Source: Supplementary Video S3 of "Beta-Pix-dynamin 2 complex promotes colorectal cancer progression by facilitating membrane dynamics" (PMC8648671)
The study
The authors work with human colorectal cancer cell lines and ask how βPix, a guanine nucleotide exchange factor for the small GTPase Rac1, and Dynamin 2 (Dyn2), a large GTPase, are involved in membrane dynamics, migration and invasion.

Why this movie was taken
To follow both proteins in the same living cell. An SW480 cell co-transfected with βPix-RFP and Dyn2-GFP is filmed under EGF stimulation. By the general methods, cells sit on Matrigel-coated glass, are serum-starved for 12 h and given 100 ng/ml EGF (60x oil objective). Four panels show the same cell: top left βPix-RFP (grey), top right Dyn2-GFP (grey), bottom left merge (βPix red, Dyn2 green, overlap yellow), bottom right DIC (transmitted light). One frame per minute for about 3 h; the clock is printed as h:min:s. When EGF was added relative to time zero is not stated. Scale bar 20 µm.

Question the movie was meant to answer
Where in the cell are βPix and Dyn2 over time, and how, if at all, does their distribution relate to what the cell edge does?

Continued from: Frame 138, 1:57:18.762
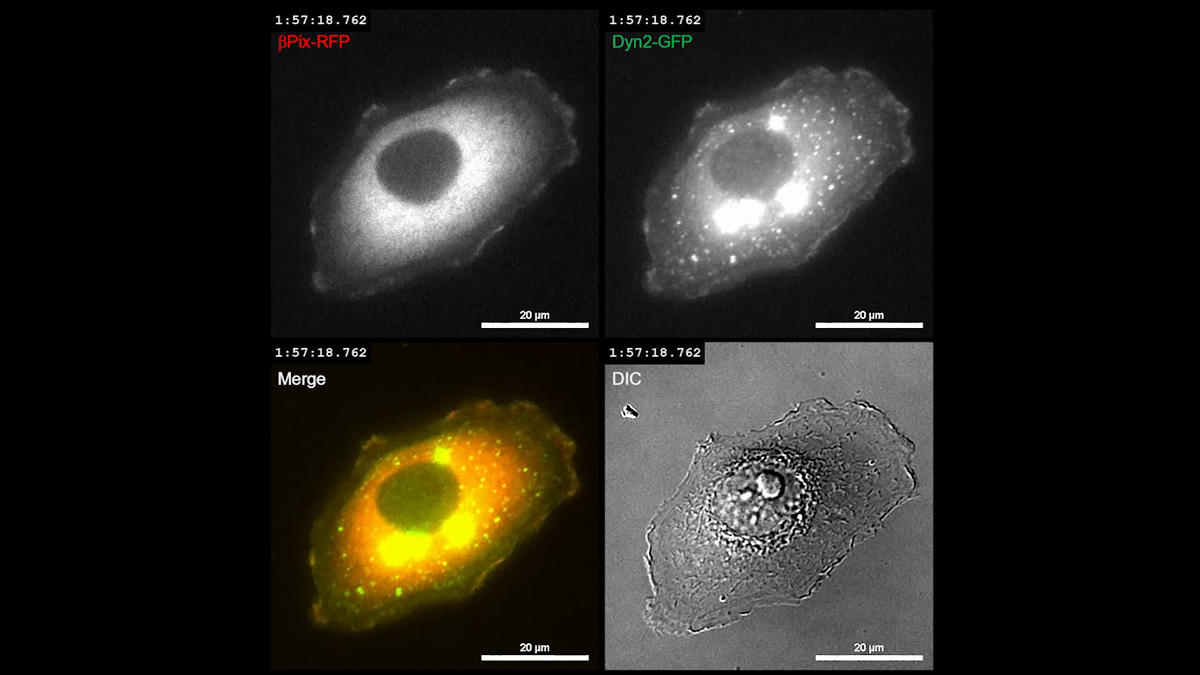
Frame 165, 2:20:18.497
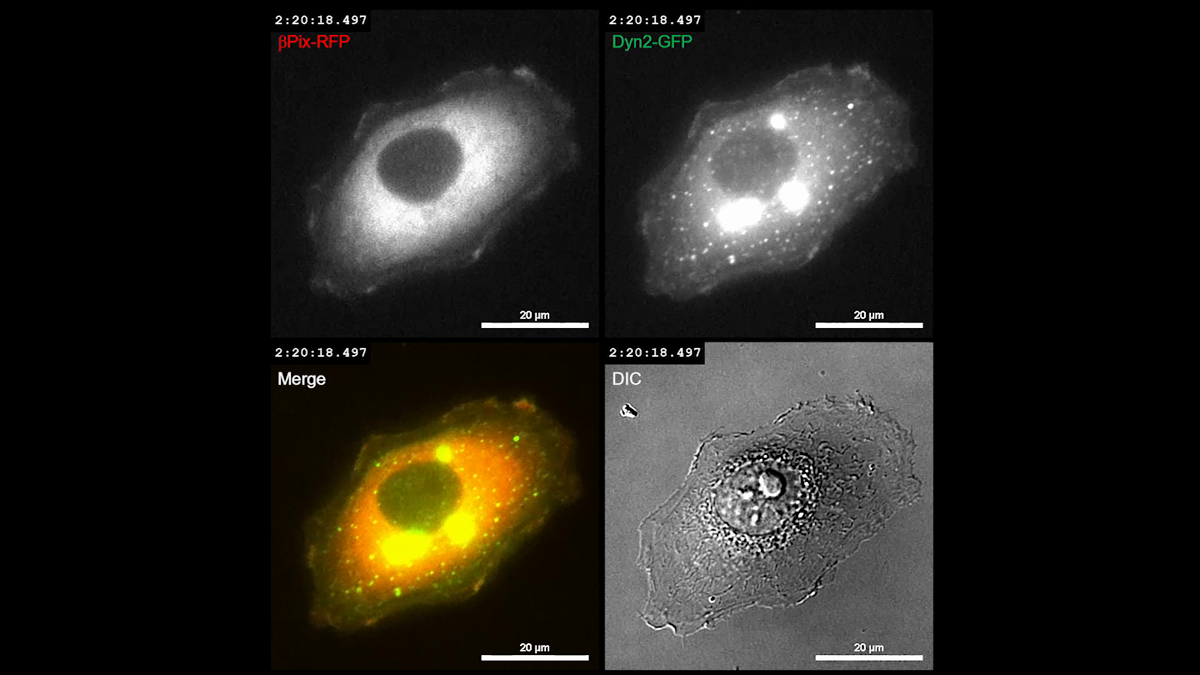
The cell converts some ruffled margin into flatter lamella while ruffling continues elsewhere. The compact upper-left protrusion opens into a broad flap: βPix and Dyn2 trace its outer rim near 2:12, then weaken to a thin outline by 2:20. The left margin moves outward by about a micrometre as its thick fold thins, keeping only a narrow streak of the pair. Probably these edges spread once folding subsides; again, shared signal is strongest at a folded or newly remodelled rim rather than wherever the edge has advanced.

At the tip, both proteins line a sharp rim near 2:12 but have mostly left it by 2:20, when the strongest patch sits on its upper shoulder, over finely ruffled membrane in DIC. The lower-right streak shortens to a small patch. Rac1-driven remodelling remains plausible but unmeasured.

A very bright Dyn2 body appears near the upper shoulder between 2:06 and 2:07 and persists to 2:20 without matching βPix. In other cells, coated pits bearing dynamin typically last a minute or two (PMC5927468), so an endosome, a clathrin plaque or an aggregate is likelier. Its arrival within one minute suggests that it moved or came into focus rather than slowly assembling there. The nucleus stays put.

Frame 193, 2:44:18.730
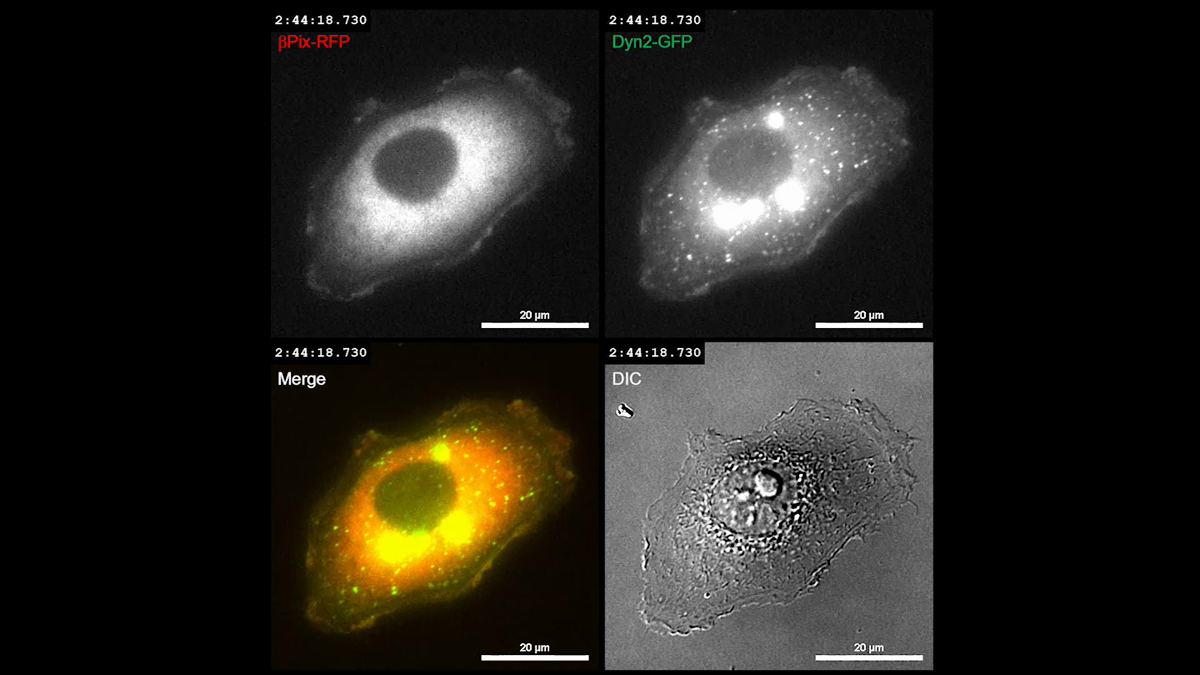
The cell reverses some of the spreading seen earlier and returns to cyclic ruffling, again with βPix and Dyn2 together. The broad upper-left flap narrows and gains a compact shared patch at about 2:23-2:26. The patch fades, and the site ends as a compact, spiky knob holding both proteins, with its flanks drawn in. Its flattening was therefore only temporary. A shared patch on the left margin builds over a thick DIC fold, peaks near 2:33 and is largely gone by 2:37.

Around the tip, activity passes from the right rim at 2:32 to the upper shoulder at 2:37. It then spreads into an arc by 2:40, matching a long DIC fold, and breaks into small patches by 2:44. Spikes, probably retraction fibres, remain, and the tip has not advanced after drift. Repeated local Rac1 activation without firm adhesion could explain this, but neither is measured.

The bright Dyn2 body near the shoulder moves inward by about 2 µm, elongates at 2:26, trails a fine tail by 2:28 and has lost its brightness by 2:29, with no βPix on it. A tubulating or fragmenting endosome would look like this, which makes a static aggregate or plaque less likely. One perinuclear Dyn2 mass becomes slightly more two-lobed, perhaps through a focus change.

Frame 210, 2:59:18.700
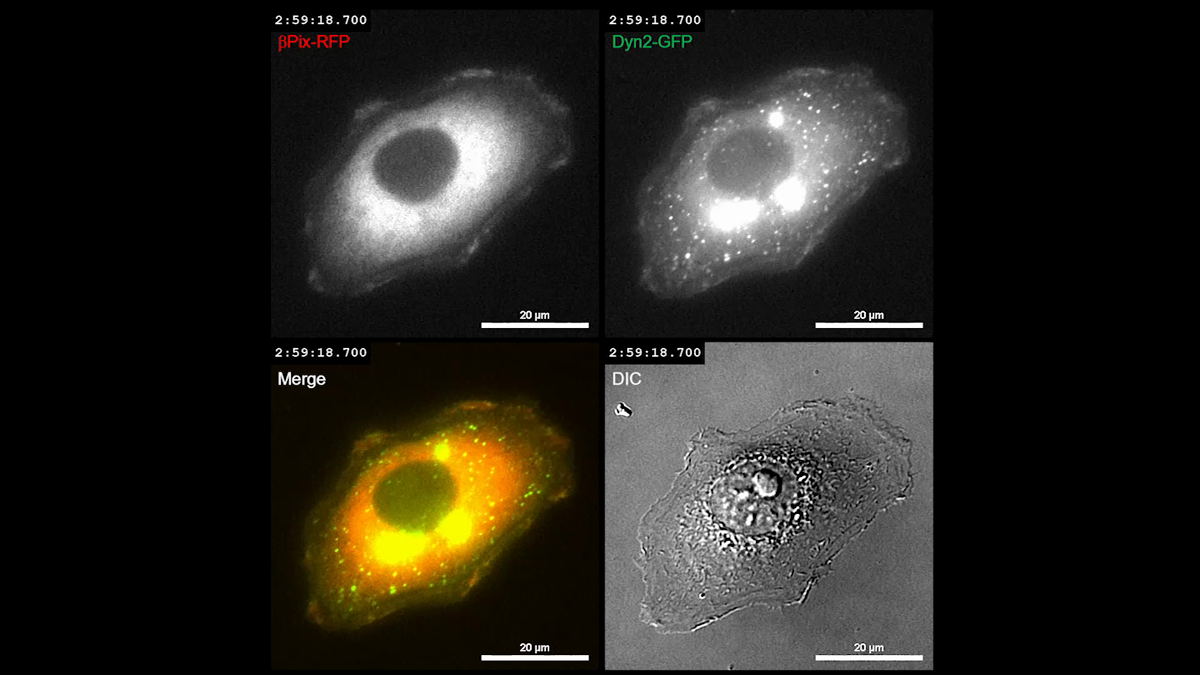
The cell smooths and re-spreads parts of its rim while new ruffles start elsewhere, and βPix and Dyn2 again move together. The upper-left knob opens into a rounded flap by 2:59, with both proteins along its outer arc, another turn of the fold-and-spread cycle at this favoured site. The tip's spikes give way to a smoother, continuous edge by about 2:51, probably as lamella fills in between them. The long lower-right streak breaks up: a patch just below the tip is strong near 2:50 and fades, while another builds at a folded corner farther along the flank. Shared signal also lengthens into a streak on the upper margin, matching a DIC fold. The left margin flattens and holds little of the pair.

After three hours there is still no stable front, and the nucleus has moved less than a micrometre. The one large lasting gain is the shoulder beside the tip, which stays where it spread in the first 70 minutes. The movie supports shared enrichment at remodelling edges, probably linked to Rac1, but cannot show causation or exclude local thickness. Dyn2 puncta remain without clear βPix partners. The two-lobed Dyn2 mass looks more merged again, so that change was reversible and may have been focus.

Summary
An SW480 cell reshapes its edge by switching actin assembly on and off locally. EGF receptor signalling is known to activate Rac1, partly through βPix, while Dyn2 cuts vesicles from membrane and in other cells also acts on ruffle actin. At 0:00 the cell is spread without a dominant front, and βPix and Dyn2 mark the rim only faintly. By 0:22 both concentrate at folded or remodelling edge. Meanwhile the concave shoulder between the upper margin and the right-hand tip begins to fill, advancing about 5 µm by 1:08 and then staying there. Most of that advance carries little of the pair, which brightens there only after about an hour, as a lobe folds. Activity then moves around the rim: strong on that lobe at 1:08, divided among several small sites at 1:33, and in narrower patches by 1:57. The upper-left protrusion repeatedly folds and opens, into a compact knot at 1:32, a broad flap at 2:12-2:20, a knob at 2:44 and a flap again at 2:59. Over three hours the nucleus moves less than a micrometre after drift, and no stable front forms. βPix otherwise remains a diffuse cytoplasmic pool, whereas Dyn2 also occupies puncta and perinuclear masses.

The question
Partly answered. βPix and Dyn2 share patches at the edge, and these rise and fall together within the one-minute sampling, with ruffling, folding and rim remodelling. The clearest frames are 1:08 (tip lobe), 1:33 (upper-left arc and tip) and 2:59 (upper-margin streak over a DIC fold). The pair does not simply mark advance. The shoulder spreads with weak signal, as the left margin does by a micrometre or less near 1:20 and 2:20, and around the rim brightening tends to follow the start of local retraction by about a minute, though this link is modest. Away from the rim, Dyn2 puncta have almost no matching βPix, so neither leak between channels nor a general association explains the shared edge signal. The movie cannot show that the proteins bind, which arrives first within a minute, or that either drives ruffling. Without a volume marker, thicker folds may explain some enrichment, and without a known addition time or an unstimulated comparison for this pair, EGF dependence is untested.

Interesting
One protrusion site seems to have memory. The upper-left site carries both proteins from about 0:11 or slightly earlier and still cycles at 2:59, close to where the nucleus approaches the margin. Stable adhesions, cortical signalling or local geometry could favour it. I am confident that it persists, but not of the cause. Paxillin and Rac1 biosensor imaging, with local Rac1 photoactivation, would help.

The edge can spread with little of the pair. The shoulder's lasting advance suggests that flat lamella needs less βPix and Dyn2 than ruffles do, or is simply too thin to show them. In prostate cancer cells, Rac1-driven extension and ruffling are separable (PMC4029798). I am confident of the weak signal, but not of the reason. Ratio imaging against cytosolic and membrane markers, plus depletion and rescue of each protein, could separate these explanations.

Dyn2 probably occupies distinct pools. The perinuclear masses persist. One very bright body appears at 2:07, lasts about 20 minutes, far beyond a typical coated pit (PMC5927468), then moves inward, grows a tail and loses its brightness by 2:29. That behaviour suits an endosome better than a plaque or static aggregate. The separation from βPix is fairly secure, but identity is not. Endogenously tagged Dyn2 with clathrin, Rab5 and Golgi markers, filmed faster, would test this.

